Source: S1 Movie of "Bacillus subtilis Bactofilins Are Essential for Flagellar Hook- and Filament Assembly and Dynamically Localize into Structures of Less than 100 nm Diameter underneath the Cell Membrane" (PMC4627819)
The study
Bactofilins are a widespread bacterial protein family previously implicated in cell shape and motility. The authors delete, tag and express the two B. subtilis bactofilins, BacE and BacF, to ask what they do in motility and where they are in living cells.

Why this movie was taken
It belongs to the localization part of the work, where different expression levels are compared. Live B. subtilis cells make BacE fused at its N-terminus to yellow fluorescent protein (YFP-BacE), here overproduced: the text describes induction as an additional copy in the cell. The exact strain is not stated for this movie; it is probably a xylose-inducible copy at the amyE locus in otherwise wild-type cells. Single greyscale panel, apparently the YFP fluorescence channel; brighter means more YFP-BacE. 37 frames. Frame interval and scale are not given for this movie (other YFP streams in the paper use 0.2 s intervals), and no clock or scale bar is visible in the frames supplied.

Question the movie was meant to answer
When YFP-BacE is overproduced, how is its signal arranged inside the cells, and does this arrangement change over time?

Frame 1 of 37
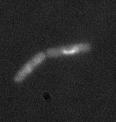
Bactofilins are small proteins that, in other bacteria, polymerise through a β-helical core without needing a bound nucleotide, often forming scaffolds at the membrane. B. subtilis has two, BacE and BacF, and the wider study asks what they do in motility. Here the rod-shaped cells carry extra YFP-BacE, so the experiment probes how the protein arranges itself when its concentration is raised, and whether any assembly stays put or rearranges.

At the start, neighbouring cells in a short chain hold the protein in very different states. In one cell, YFP-BacE is mostly dispersed, filling the rod with two slightly denser zones and a shallow trough between them. Beyond the junction, the chain contains an elongated, curved assembly, about three times brighter than the signal beside it, running along one side and then bending obliquely across the rod's width. The segment between this structure and the junction is dim and even, as if little protein remains there; it may be part of the same cell or a separate, low-expressing one, since no septum is clear.

The curved path suggests a filament or bundle following the inner cell surface, perhaps formed once YFP-BacE passes a threshold for assembly. The threshold alone may not decide it, because the neighbour's diffuse signal is the brighter of the two and its total is only slightly lower. A row of unresolved clusters, or tag-driven aggregation, could look similar. One frame cannot show whether it moves.

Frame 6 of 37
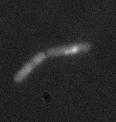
The YFP-BacE assembly is mobile: it changes shape from one frame to the next but stays in the same middle stretch of its cell. The curved band first gathers into a bright focus on the side away from the junction, leaving only a faint tail. It then spreads back into an elongated, oblique form, and now it is again a focus with a weaker tail toward the junction. The far end holds its place throughout, and only the end nearer the junction advances and retreats, by roughly a tenth of the cell's length.

Because it reverses, this is not steady growth or collapse. A flexible bundle or loosely linked clusters probably bend, tilt and pass through the focal plane; if frames are sub-second, that is easier to explain than repeated disassembly and repolymerisation. The main arm keeps to the same side of the rod, so a filament that follows the surface while moving remains possible.

The neighbouring cell keeps its YFP-BacE dispersed, so these changes are specific to the assembly. The assembly's peak is dimmer than at the start, which bleaching or defocus could explain without loss of protein.

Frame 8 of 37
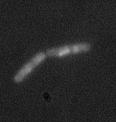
The YFP-BacE assembly extends toward the junction while its far end holds its place, and its signal then resolves into two parts. The compact focus first opens into a continuous band along one side of the rod, with an oblique extension away from the junction. It then appears as an oblique bar nearer the junction and a rounder, weaker patch farther away, with a dim gap between them. The peak falls as the signal spreads, while the cell's total barely changes, which fits redistribution of existing protein better than new synthesis.

The gap may be real separation of loosely joined clusters, or one flexible bundle whose middle has left focus; these frames cannot separate the two.

The leading end has moved into part of the formerly dim stretch, so at least that part belongs to the same cell as the assembly. The unmoving far end hints at a barrier or loose attachment there, although neither is visible. The neighbour's YFP-BacE remains mostly dispersed.

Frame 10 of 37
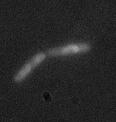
The YFP-BacE assembly closes its gap and its arm crosses to the opposite side of the rod, so the split was not a lasting break. At first the oblique bar near the junction and the rounder patch both persist while the gap between them partly fills, with the bar still on its original side. One frame later the bar is gone from there: most of the signal sits in a focus at the patch's former position, and the broad, weaker band trailing toward the junction now lies just across the cell's midline. The rod itself has not shifted, so the assembly moved inside the cell.

The arm has probably rolled around the cell's long axis along the upper or lower surface, or cut through the cytoplasm; the route is not resolved. Both cells also dim and soften in this frame, so the whole field has drifted slightly out of focus, which explains part of the lost outline. A quick return from the split favours a flexible bundle or loosely tethered clusters over fragments that have to repolymerise.

The neighbour's YFP-BacE still forms two long, slightly denser zones with a dimmer stretch between them, as it has since the start, so this is a steady pattern, not a new assembly. Its cause is not visible here.

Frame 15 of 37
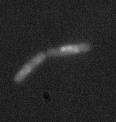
The YFP-BacE assembly settles on the side of the rod opposite to where its arm began, spread along the middle of its cell. For several frames the protein forms a broad, soft band. A focus then stands out at the end away from the junction, and one frame later the brightest part is at the end nearer the junction, joined to a sharper band along the new side and a weaker patch at the far end. The layout is roughly the mirror image of the early one, as expected if a bent bundle has rolled about the cell's long axis, though a path through the cytoplasm would give the same result.

The whole field regains focus over these frames, since the neighbour brightens too, so part of the sharpening is optical. The switch in where the signal peaks needs more than that, and fits a flexible bundle or loosely linked clusters tilting through the focal plane better than new assembly.

The assembly stays short of both cell ends, where the signal is dim and even, and its far limit has not moved. Its mobility therefore seems locally confined, perhaps by crowding, attachment or its own size, though nothing here identifies the barrier. The neighbour keeps the same two weak zones.

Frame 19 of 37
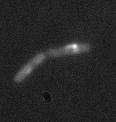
The YFP-BacE assembly draws together at the end away from the junction, passing through a sequence of shapes that suggests one flexible, linked structure. The protein first condenses into a short bar close to the cell edge, on the side it crossed to, with a separate patch beyond a dim gap. The bar then lengthens and arches across to the patch's position. Now a very bright focus sits at the bend, with a short tail along the side and a weaker limb crossing the rod, while the stretch nearer the junction has dimmed.

The bundle has probably folded, or turned partly along the viewing axis so that its signal overlaps; clusters converging would look similar. The peak's recovery makes bleaching or protein loss a poor explanation for the earlier dimming. The arch also allows a mobile filament that follows the cell surface in places, although membrane contact is not resolved.

The neighbour keeps its two slightly denser zones unchanged, so the rearrangement again belongs to the assembly alone.

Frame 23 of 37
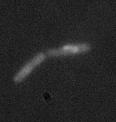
The YFP-BacE assembly opens out from its compact state while keeping the same basic bent architecture, which supports one connected structure over clusters that meet by chance. The bright focus at the bend first spreads into a thick bar along one side of the rod, still joined to the limb crossing the cell. The signal then weights toward that crossing limb for two frames, and finally evens out into two joined lobes, one along the side nearer the junction and a rounder one at the far end.

The hook stays recognisable throughout, so the bundle probably has some stiffness and is bending or rolling inside the cell more than it is being remade. The peak loses nearly half its height in three similar steps as the hook opens, while the cell's total falls only about a tenth, in parallel with the neighbour. Spreading and tilt out of focus therefore explain most of the dimming, with a small share from bleaching or focus, and no loss of protein is needed.

The neighbour dims slightly as a whole but keeps its two weak zones, without any compact assembly.

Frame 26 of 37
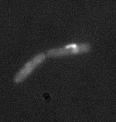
The YFP-BacE assembly returns to a compact hook, now in its clearest filament-like form so far. From a dim, broad band, the protein reappears within one frame as a bar along one side of the rod, with a bright bend and a limb crossing the cell. The bar then narrows into a smooth, thin arc at the cell's edge, while the crossing limb stays broad and faint.

A sharp arm joined to a blurred one suggests that the two lie at different depths, as expected if a bundle curves around the inner cell surface. At least one arm may therefore run along the membrane, although contact is unresolved.

The peak nearly doubles while the cell's total rises by less than a tenth, and the neighbour brightens by a similar small amount. This fits reorientation, with slightly better focus, and not new synthesis. The end nearer the junction has also drawn back slightly, leaving even, diffuse signal. The neighbour keeps its two weak zones, with a shallower trough in this frame.

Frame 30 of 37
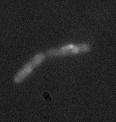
The YFP-BacE assembly holds its hooked shape for a few frames, then loosens and spreads again, so the compact hook is a passing conformation, not an end state. The arm along the cell side first stays strong while the crossing limb brightens. That arm then thins and fades as the bend stays bright, and the whole hook dims. Now a small focus sits slightly nearer the junction, with a weak tail reaching further that way and a rounder patch beyond a faint gap. The end's earlier withdrawal was therefore reversible.

The two arms change brightness at different times while the neighbouring cell stays about as sharp, so a shift in focus of the whole field is unlikely to be the main cause. The bundle probably pivots and unbends, putting different parts in focus. Some disassembly is possible, but the surrounding diffuse signal does not clearly rise. The faint gap resembles earlier splits that closed, so it need not be a break.

The neighbour's YFP-BacE keeps its two weak zones, with no compact assembly.

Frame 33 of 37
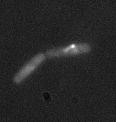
The YFP-BacE assembly gathers back into its compact form, reversing the loosening seen just before. It first softens further into a band along one side of the rod plus a broad patch. Within one frame the protein then reappears as an intense focus at the bend, with a short arm toward the junction and a weak crossing limb. The focus stays bright into the current frame while the rounder patch fades to a diffuse haze. The peak nearly doubles in that one frame while the neighbour brightens by less than a tenth, so better focus is only a small part of it. Recovery this abrupt again favours folding or end-on alignment of existing polymer over new assembly, and argues against lasting disassembly during the earlier dimming.

The arm's tip now slants inward from the cell edge, so continuous membrane attachment along that arm looks less likely. The bend stays close to the cell edge through the loosening and the recovery, so it could be a loose pivot or simply the densest part of the bundle; no anchor is resolved.

The neighbour's YFP-BacE stays diffuse, with only a slight density near mid-cell.

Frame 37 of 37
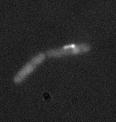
The YFP-BacE assembly swings one arm about its bend, much as a fairly stiff bundle would if held loosely at that point. The bright focus at the bend barely moves, while the arm's tip, which had slanted into the cell, swings out to the cell edge within a frame and then wavers slightly. The arm keeps a similar length and ends sharp and nearly parallel to the edge, so it is reorienting more than growing. This strengthens the loose-pivot idea, although crowding could also hold the bend for so few frames. The arm probably meets the membrane intermittently, without stable attachment along its length.

The patch across the rod, which had faded to haze, is again a compact blur beside the bend, so that protein had not been lost.

Over the whole movie, overproduced YFP-BacE forms a persistent, flexible, filament-like assembly here, while the neighbour's remains mostly diffuse. Being overproduced and tagged, this structure may not reflect BacE's normal arrangement.

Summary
Bactofilins in other bacteria polymerise without nucleotide, so raising BacE's concentration could drive its assembly. Here one cell holds overproduced YFP-BacE in a large, elongated assembly, while its neighbour keeps the protein mostly diffuse, in two weak, steady zones. Times are frame numbers, because the interval is unknown.

At frame 1 the assembly curves along one side of its cell and bends across the rod. It gathers and spreads repeatedly, with an apparent split at frame 8. Between frames 9 and 10, as the gap closes, its arm crosses to the opposite side of the rod and stays there. By frame 19 it forms a hook on that side, with a bright bend, one arm along the cell edge and a limb crossing the rod. The hook opens by 23, returns by 26, loosens by 30 and is compact again by 33. By frame 37 its arm has swung to the edge about a nearly stationary bend.

Total signal falls by about a fifth in both cells alike, as bleaching would give, so shape changes need no synthesis or loss. The reversals fit a flexible bundle that bends, rolls and tilts through focus better than repeated repolymerisation, although linked clusters remain possible.

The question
Overproduced YFP-BacE forms an extended, filament-like assembly beside a diffuse pool in one cell, and is mostly diffuse in the other. The assembly's arrangement changes continually: curved at frame 1, a broad band with a focus at 10, hooked at 19, loosened at 30, and a sharp arm with a bright bend at 37. It persists throughout and stays in the middle stretch of its cell.

The movie answers the question partly. Rearrangement is clear, but polymer structure, membrane contact and speed are not resolved. With only two clearly distinguished cells and no normal-expression control in view, it cannot show how typical this is or that overproduction causes it. Two other YFP-BacE movies of the study show mainly compact, mobile foci, and BacE has been described as mobile 60–70 nm assemblies at the membrane [PMC9103452], so this long form is probably unusual. In Myxococcus, overexpressed BacM forms thick rods in nearly all cells [PMC4372379], which makes bundling of excess BacE plausible.

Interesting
1. The neighbour's diffuse signal is brighter than the diffuse signal flanking the assembly throughout, although the assembly's cell holds only about a sixth more signal in total. Assembly may deplete the soluble pool and depend on rare nucleation more than on a simple threshold. Moderately sure; focus matters. Test: titrate xylose, and measure total and diffuse YFP per cell as assemblies first appear.

2. The assembly's arm switches sides within one frame, between 9 and 10, and its tilt reverses like a mirror image while the cell stays still. It may roll around the cell axis or cross the cytoplasm. Confident of the switch, unsure of the route, partly because focus softens then. Test: fast three-dimensional imaging with a membrane dye.

3. The assembly's far limit stays about three-quarters of the way along the cell, moving little in all 37 frames, while the end nearer the junction moves by up to a quarter of the cell's length. Crowding or a loose anchor could hold the far end. Low confidence. In B. subtilis, ribosome-rich poles confine large complexes [PMC9827431]. Test: label DNA and ribosomes, perturb them, and track both ends over longer movies; a monomeric-tag control would check for YFP-driven clustering.

